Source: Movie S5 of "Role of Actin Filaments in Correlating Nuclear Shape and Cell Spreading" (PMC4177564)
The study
The authors use cultured mouse mesenchymal stem cells to ask how the area a cell covers on its substrate, the shape of its nucleus and its actin cytoskeleton relate to one another. They vary substrate stiffness, treat cells with drugs or siRNA, detach them with trypsin, and load them mechanically.

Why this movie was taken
It belongs to the external loading experiment. Cells were grown for 8 h on coverslips coated with a low concentration of fibronectin (0.05 µg/ml), then a plano-convex glass lens was laid on them so that its weight pressed on them from above. Lenses of 0.97 g and 1.07 g were used; which one applies here is not known. The place of greatest pressure could be found only after the lens was down, so the start of loading is not recorded. No drug or fluorescent marker is mentioned for this movie; it appears to be phase contrast, seen with the lens in place. Single panel, 47 frames, about 40 s apart; printed clock 00:00:00 to 00:30:40 (read as h:min:s). Scale bar 10 µm.

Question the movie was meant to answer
What happens to the outline, area and nucleus of cells over time while they are under a compressive load?

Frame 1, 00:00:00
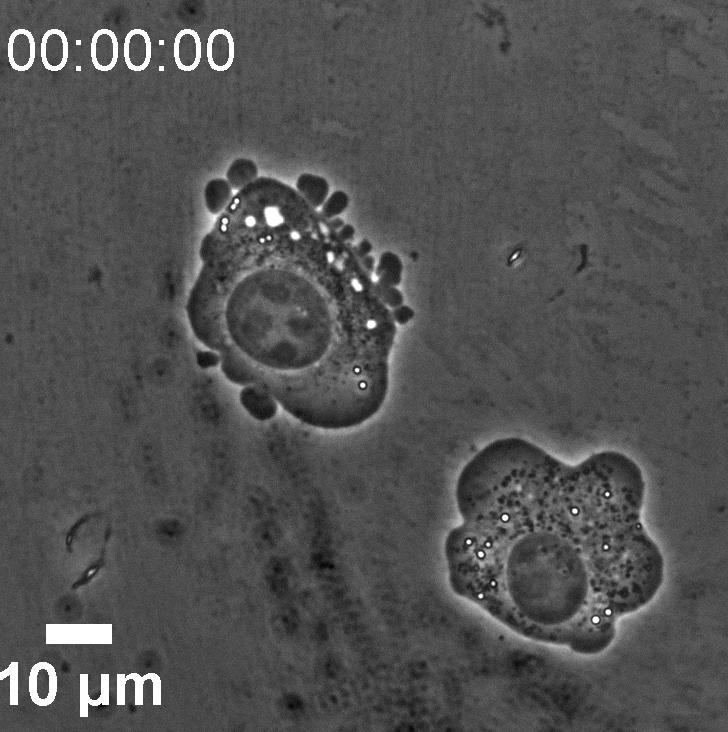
The two mouse mesenchymal stem cells are already under load, and they look flattened and pressurised rather than actively spread. Such a cell normally spreads by extending actin-rich lamellipodia and anchoring them through integrins to fibronectin. Its contractile actomyosin cortex holds the membrane in, while actin and intermediate filaments pass force to the nucleus. With so little fibronectin here, adhesion is probably weak, and neither cell shows a lamella or stress fibres. The experiment asks whether pressing from above, instead of pulling through adhesions, changes cell area and nuclear shape.

The upper cell carries clusters of rounded, organelle-free blebs, some joined to the body by narrow necks. In other cells, blebs form where the membrane detaches from the cortex or the cortex breaks, and cytosol is pushed out. Squeezing could promote that here, but weak attachment is an alternative: freshly seeded mouse mesenchymal precursors bleb all round with no load at all (PMC4773234). The lower cell instead bulges in broad lobes, with granules reaching into several of them, so its edge may be yielding over wider stretches. Both nuclei are smooth, rounded ovals, about 14 by 16 µm in the upper cell and 12 by 14 µm in the lower, with dark patches inside that are probably nucleoli. The refractile bodies are probably lipid droplets or vacuoles. Because the onset of loading was missed, how much of this shape the lens caused is unknown.

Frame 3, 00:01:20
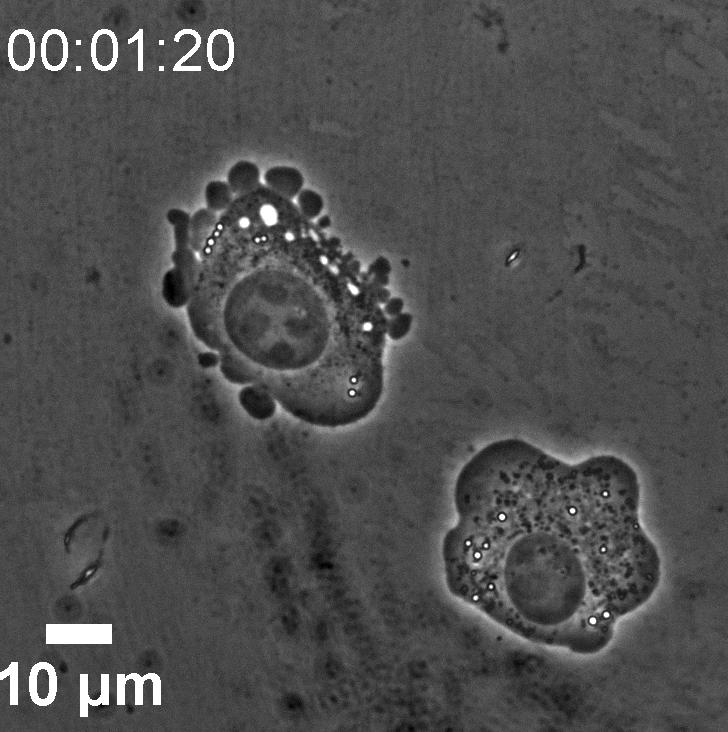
The upper cell is blebbing actively, so its cortex keeps failing and reorganising under a load that is probably near constant. Within 40 s, its flank beside the nucleus, smooth at first, pushes out a dark, organelle-free bulb. By 1:20 this bulb is part of a knobbed chain of protrusions about 15 µm long, lying along the cell edge. That speed fits pressure-driven cytosol flow better than actin-driven lamellipodial growth. On the opposite flank, a large bleb shrinks and its neighbours regroup, while a bleb near the apex widens and shifts along the margin. The body edge under the apical blebs has drawn in by 1–2 µm, and the nearby row of refractile droplets has moved inward. Actomyosin contraction is probably helping the lens pressurise the cytoplasm, though passive redistribution of fluid could contribute.

The lower cell keeps its broad lobes with only slight edge changes. Both nuclei keep their outlines, so this remodelling is confined to the cell periphery.

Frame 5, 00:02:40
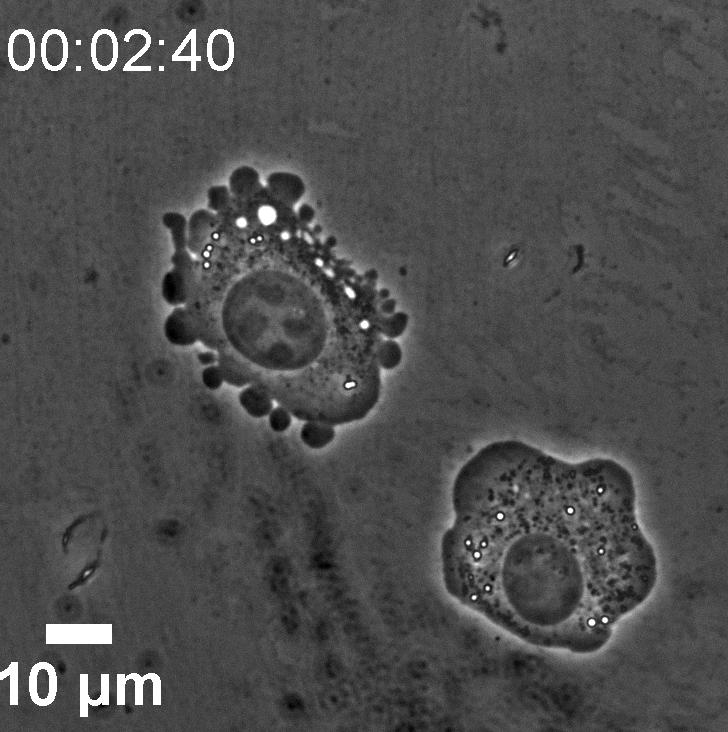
The upper cell's blebbing has spread into the last large stretch of smooth margin, so failure at the membrane-cortex boundary is no longer confined to its first sites. By 2:00 one new bleb rises on each flank. By 2:40 another, about 5 µm wide, bulges beside the nucleus where the edge was smooth, and two more, about 3 and 5 µm, emerge from the broad pole facing the lower cell. The body margin there flattens and draws in, suggesting that cytosol moves into the blebs while the cortex probably contracts. Lens pressure alone could also drive this flow.

On the opposite flank, a knobbed cluster shrinks over the same 80 s, and one apical bleb gets smaller. In other cells, retraction follows rebuilding of an actomyosin cortex under the bleb membrane, so this cell probably retains some repair capacity. The earlier chain of knobs persists, however.

Both nuclei keep their size and outline, and the lower cell stays lobed without blebbing, so the two cells still respond differently.

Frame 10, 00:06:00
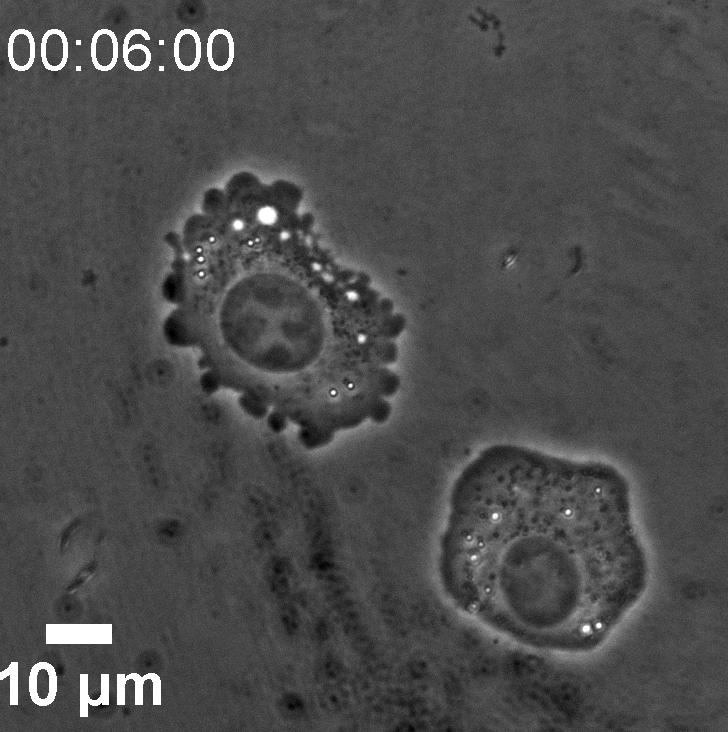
The upper cell's blebbing front completes its advance and then slows, suggesting that pressure is nearing balance with cortical and membrane tension. The last smooth corner of its margin, near the lower cell, gives way in sequence: one bleb by 3:20, then a neighbour by 4:00, each about 4 µm across. After that, no comparably large bleb appears. Instead, several existing ones sit on wider bases, notably at the pole facing the lower cell, where a narrow-necked bleb becomes a broad projection. Cytoplasm probably flows into the necks while a new cortex stabilises the bleb membrane, though slow swelling is possible. The outer knob of the earlier chain, which I had called persistent, now shrinks and draws toward the body.

The lower cell still forms no blebs, but its lobes flatten and the flank farthest from the upper cell draws in by 1–1.5 µm, perhaps through cortical tension or partial unloading. Its granules fade, probably from focus drift. Both nuclei keep their size and outline, so peripheral remodelling is not visibly deforming them.

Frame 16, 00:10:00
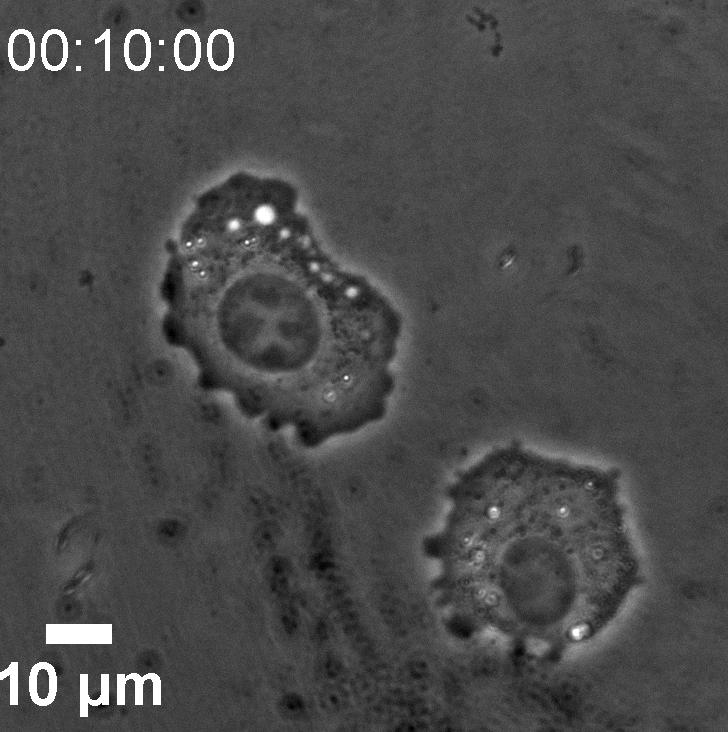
The lower cell now starts to bleb, so the two cells differ in timing rather than in kind, as I had suggested. Its first bleb opens by 6:40 at the corner near the nucleus. More follow along the adjoining flank by 7:20, including one about 3 µm wide by 8:00, and along the nuclear end by 8:40–9:20. Meanwhile the body edge draws in by about 1 µm and small points appear at its other corners, with straight or slightly concave margin between them. The membrane is probably held there by residual adhesions while the cortex contracts and pushes cytosol out elsewhere. Rising lens pressure could also trigger this, and makes partial unloading less likely.

The upper cell moves the other way: its blebs broaden and the clefts between them fill while their tips barely shift, leaving a scalloped rim, most clearly after 8:40. Cytoplasm and new cortex are probably incorporating the blebs into the body. Both nuclei essentially keep their outlines.

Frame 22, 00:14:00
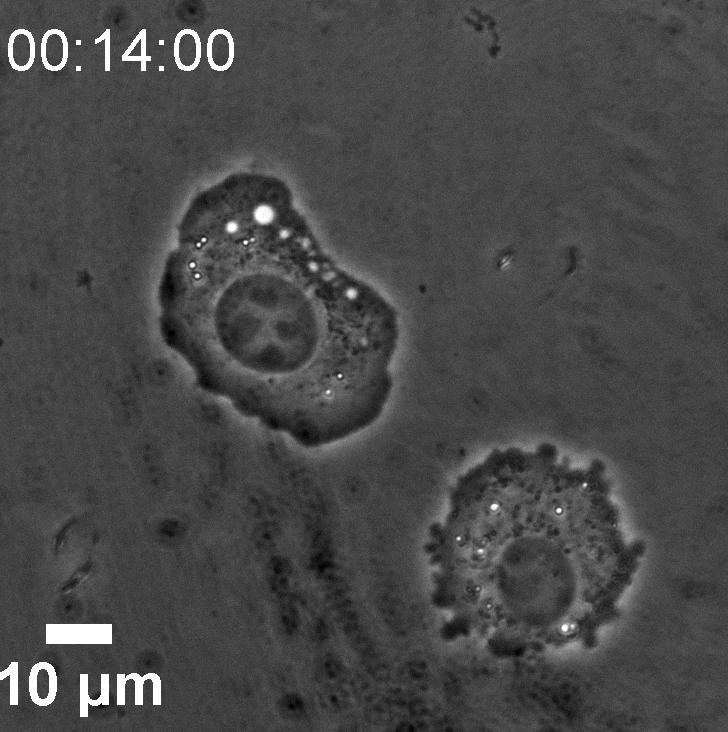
The lower cell's cortex now gives way around most of its circumference, repeating the phase the upper cell passed through earlier. Small blebs rise along the flank farthest from the upper cell from 10:40. The straight margin facing away from the nucleus then yields by 12:00, with one bleb 3–4 µm wide, and the outer corner follows by 12:40. That corner was one of the points I had attributed to residual adhesion, so any anchorage there did not keep the membrane attached to the cortex. Blebs at the nuclear end merge into a wider protrusion by 14:00. Many blebs persist for over a minute, so retraction is probably slow or weak.

The upper cell completes the opposite change: the remaining clefts largely fill and its rim becomes nearly smooth, with little change in spread area. New cortex probably now lines the former blebs, though swelling that pulls membrane folds flat would look similar.

Granules sharpen again in the lower cell, supporting focus drift as the cause of their earlier fading. Both nuclei keep their size and outline.

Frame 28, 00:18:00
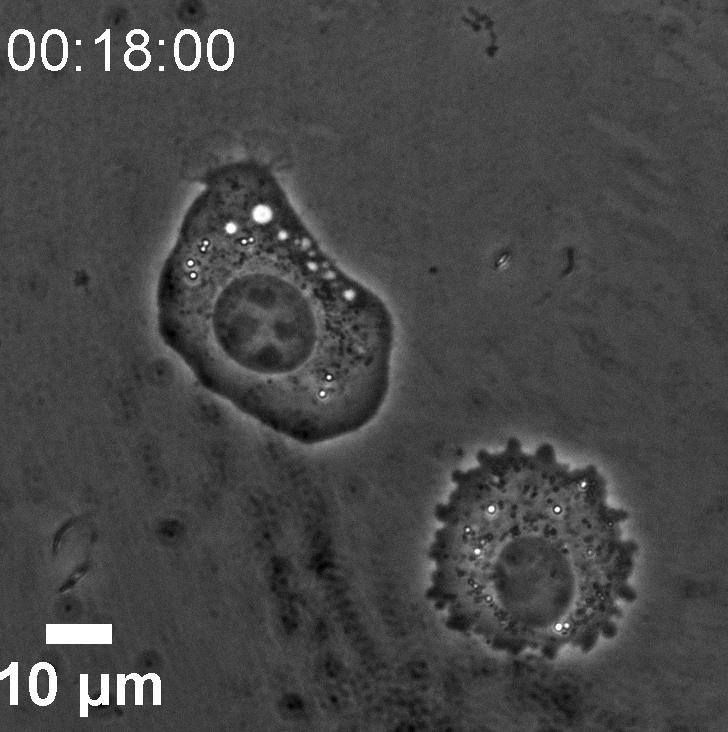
The upper cell switches from bleb absorption to a new kind of protrusion: its apex extends a thin, pale, faintly ribbed sheet. The sheet starts as small wisps by about 14:40–15:20, and by 18:00 it is a fan about 15 µm wide reaching roughly 4 µm past the body. It passes beyond the former margin, so it is not just membrane left behind by retraction. Its thinness and slow growth suggest a lamellipodium driven by actin assembly, perhaps finding some fibronectin, although attachment is not shown. The body behind it tapers as the rest of the rim becomes smooth, so active cortical repair now seems likelier than passive swelling alone.

The lower cell completes its ring of blebs when the flank facing the upper cell gives way by 15:20–16:00. The broad protrusion at its nuclear end divides into smaller knobs. From about 16:00 many knobs, 2–3 µm wide, hold their places, suggesting a partly stabilised cortex. Both nuclei keep their size and outline.

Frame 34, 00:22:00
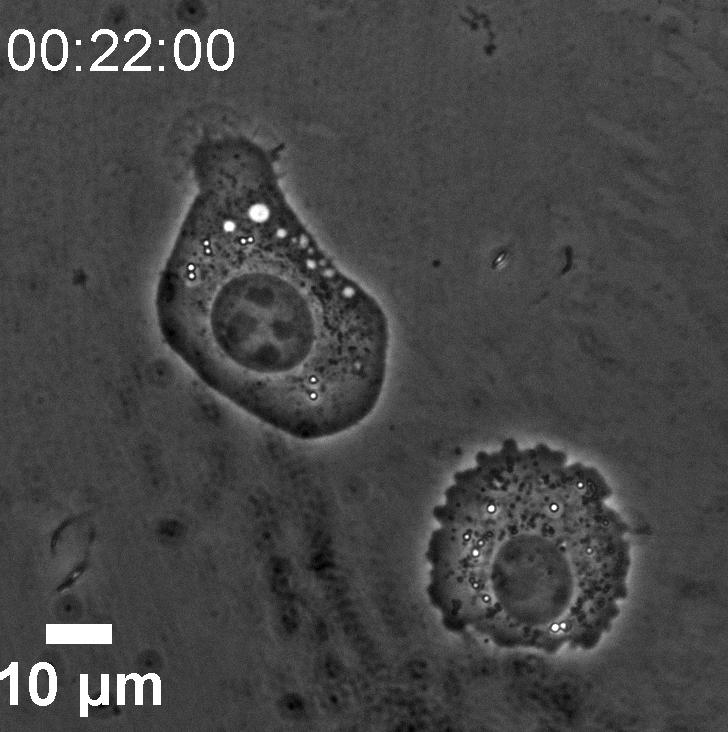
The upper cell turns its exploratory sheet into a growing cell front, as cytoplasm fills in behind the advancing lamellipodium. The thick apex moves about 4 µm forward in 4 min, over ground the sheet covered at 18:00, while the sheet keeps a few micrometres' lead. By about 20:00–20:40, the apex is a neck roughly 12 µm wide, with dark granules entering it. This steady, local advance, with short filopodium-like spikes, strengthens the case for actin assembly, probably gripping sparse fibronectin. Cortical pressure probably pushes cytoplasm in behind it; friction against the lens could also provide grip. The nucleus and large droplets stay in place and the opposite pole barely retreats, so the cell is elongating, not yet migrating.

The lower cell begins the bleb absorption its neighbour showed earlier: its knobs shorten and broaden and the clefts become shallower, probably as new cortex draws them into the body. A faint wisp projects from its outer flank by 22:00, too brief to call a lamellipodium. Both nuclei keep their size and outline.

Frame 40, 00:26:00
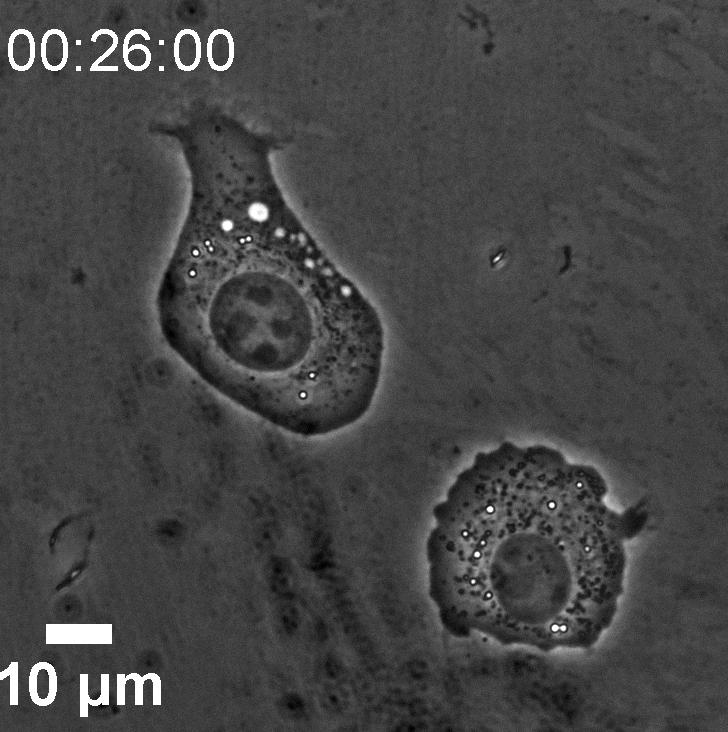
The upper cell consolidates its front: thick cytoplasm advances about 4 µm at mid-front and nearly catches up with the lamellipodium, whose outer edge gains little. Actin assembly is therefore probably slowed by membrane tension or balanced by retrograde flow, while cytoplasm keeps entering behind it. By 24:40–26:00 the front flares into two pointed corners, with concave flanks below them, and granules spread through the neck. This shape suggests that the corners grip fibronectin while actomyosin tension draws the sides inward, strengthening the case for adhesion, although no adhesions are visible. The far pole and both flanks draw in by less than 1 µm, so elongation still exceeds translocation.

The lower cell again follows its neighbour's sequence. Its knobs flatten into a gently scalloped rim, while the wisp on its outer flank opens by 23:20–24:40 into a thin, ribbed fan reaching about 5 µm past the margin, a small counterpart of its neighbour's lamellipodium. Thick cytoplasm then enters the base of the fan, and by 26:00 it forms a protrusion about 4 µm long with a spiky tip. The thin, ribbed precursor fits actin assembly better than a smooth bleb. Both nuclei keep their size and outline, so the front grows without visibly deforming them.

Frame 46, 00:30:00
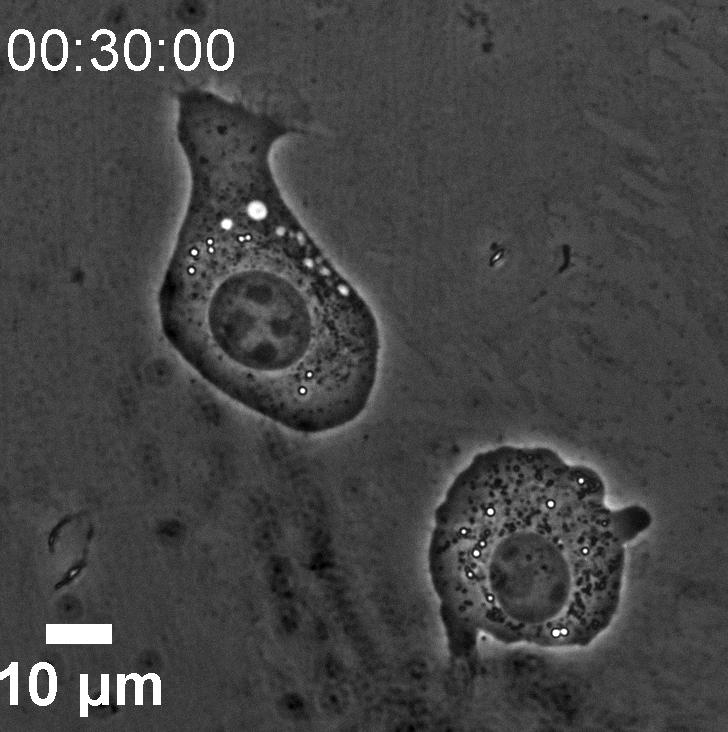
The lower cell reaches the stage at which its neighbour began to protrude, and it now extends from two sites. At the nuclear-end corner, thin spikes appear by 28:00, and thick cytoplasm fills in behind them by 29:20–30:00, forming a process about 4–5 µm long with a frayed tip. This order, thin projection before filling, again favours actin assembly followed by pressure-driven inflow. The older outer-flank protrusion goes the other way: its spikes are almost gone by 27:20 and the last traces by 28:40, leaving a smooth, rounded, thick knob, so actin assembly at its tip has probably stalled while cytosol keeps it inflated. Between this knob and the nucleus, a faint patch just outside the margin by 29:20–30:00 is probably a third, very thin sheet. The remaining rim scallops keep flattening.

The upper cell reshapes its front. One pointed corner withdraws by 28:00–28:40 while the front edge beside it fills out by 4–5 µm; toward the other corner, where the thin sheet persists, thick cytoplasm advances about 3 µm, but mid-front gains less than 1 µm. Any grip at the lost corner was therefore brief, weakening my adhesion argument there. The far pole draws in under 1 µm, and both nuclei keep their size and outline.

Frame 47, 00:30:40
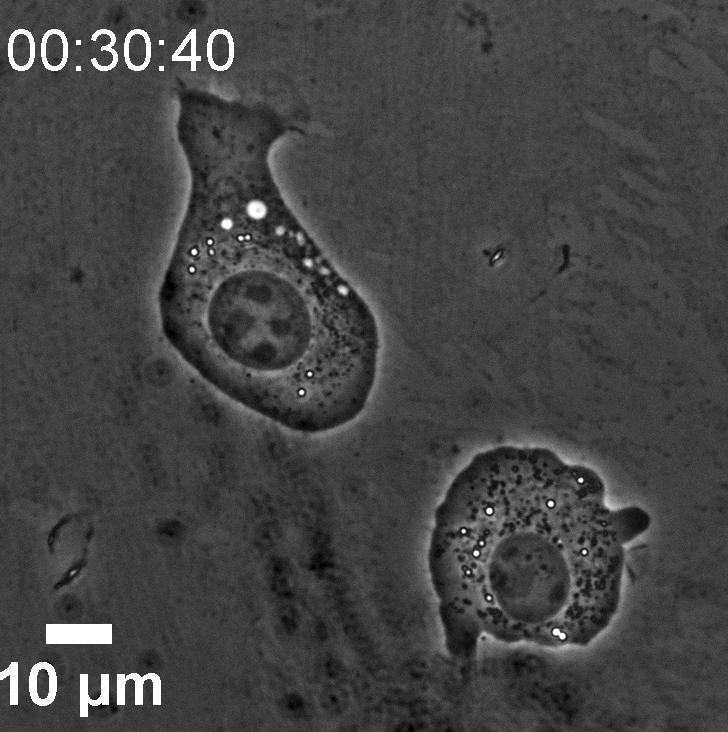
The lower cell probably consolidates a third site of actin-driven protrusion: within 40 s, two thin, straight spikes about 2–3 µm long appear on the flank between the inflated knob and the nucleus, where a faint thin sheet had shown since about 29:20. Their shape and place suggest filopodia or ribs of that very thin lamellipodium rather than blebs, but the spikes appear only in this last frame, so whether they persist or fill with cytoplasm is unknown. The smooth knob nearby and the process at the nuclear end barely change.

The upper cell pushes thick cytoplasm up to about 1 µm further at the sheet-bearing side of its front, covering part of the thin sheet, so inflow there still outpaces growth of the leading edge.

Both nuclei end with the size and outline they had at the start, the upper within about 2% in plan area and the lower unchanged. While under the lens, these cells therefore went from blebbing to probable cortical repair to local protrusion without visible nuclear deformation; the missed onset of loading leaves any initial flattening undetermined.

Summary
Both cells appear to push cytosol outward wherever membrane and cortex separate, driven by actomyosin contraction, lens pressure or both. They then probably rebuild the cortex and resume actin-driven protrusion. The upper cell blebs from the first frame, and blebs reach its last smooth margin by about 4:00. They broaden and merge from about 6:00, leaving a nearly smooth rim by 14:00. A thin sheet appears at its apex by about 15:20, and cytoplasm fills in behind it, so by 26:00 the cell has a flared neck. Its thick front advances about 11 µm from 14:00 to the end, while the far pole and flanks draw in by only 1–2.5 µm.

The lower cell begins lobed and flattens its lobes by 6:00. It follows the same sequence later: first bleb by 6:40, a nearly full ring by 16:00, absorption from about 20:00, and a small ribbed fan from 23:20 that fills into a spiky protrusion by 26:00. At the end it has a smooth knob, a frayed process and, at a third site, a faint sheet with new thin spikes. Both nuclei stay rounded ovals throughout. The molecular steps are inferred, since neither actin nor myosin was labelled.

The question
The movie answers this partly. Outline changes strongly: lobed or blebbing at 0:00, ringed by blebs at 6:00 (upper) and 14:00 (lower), and smoother with local protrusions at 26:00–30:40. Projected area changes little. The upper cell covers about 970 µm² while blebbing, 990 µm² at 14:00 and 1030 µm² at the end, a gain of about 6–7% that comes with its new front. The lower cell falls by about 5% from roughly 790 µm² as its lobes flatten and blebs rise, then recovers to within a few per cent of its start. Nuclear plan area stays near 180–185 µm² in the upper cell and returns to about 129 µm² in the lower; a small dip in the lower nucleus at 8–11 min coincides with defocus, and height cannot be seen. Sustained load therefore neither spread these cells much further nor deformed their nuclei in plan view. Initial flattening was missed, and the blebbing cannot be assigned to the lens. In the study's other loading movie (S4) a thinly spread cell shows no blebs in frames sampled over 63 min under a lens, whereas in its trypsin movie (S2) an unloaded cell blebs as it detaches. Load alone is thus neither always sufficient nor necessary; weak attachment is a plausible contributor.

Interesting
1. Both cells pass through blebbing, absorption and protrusion, the lower one several minutes later. This could be a response to load arriving unevenly, or a programme of re-spreading by poorly attached cells: unloaded mouse mesenchymal precursors bleb all round after seeding and later combine blebs with lamellipodia (PMC4773234). Confidence: high in the sequence, low in the cause, with only two cells. Test: film matched cells beside and under the lens at low and high fibronectin, with cortical actin, myosin and ezrin labelled, and inhibit ROCK.

2. Three protrusions begin as thin sheets or spikes and fill with cytoplasm later; one in the lower cell then loses its spikes and becomes a smooth knob. Actin assembly may guide pressure-driven inflow. Confidence: moderate. Test: inhibit Arp2/3 or formins, and vary load while imaging actin and adhesions.

3. The lower cell's nuclear-end process grows near the corner where its first bleb opened, and the upper cell's front near an early apical bleb cluster. Healed cortex may favour protrusion, but blebs were so widespread that chance is plausible. Confidence: low. Test: map bleb and protrusion sites in many cells, and trigger blebs locally by laser ablation.

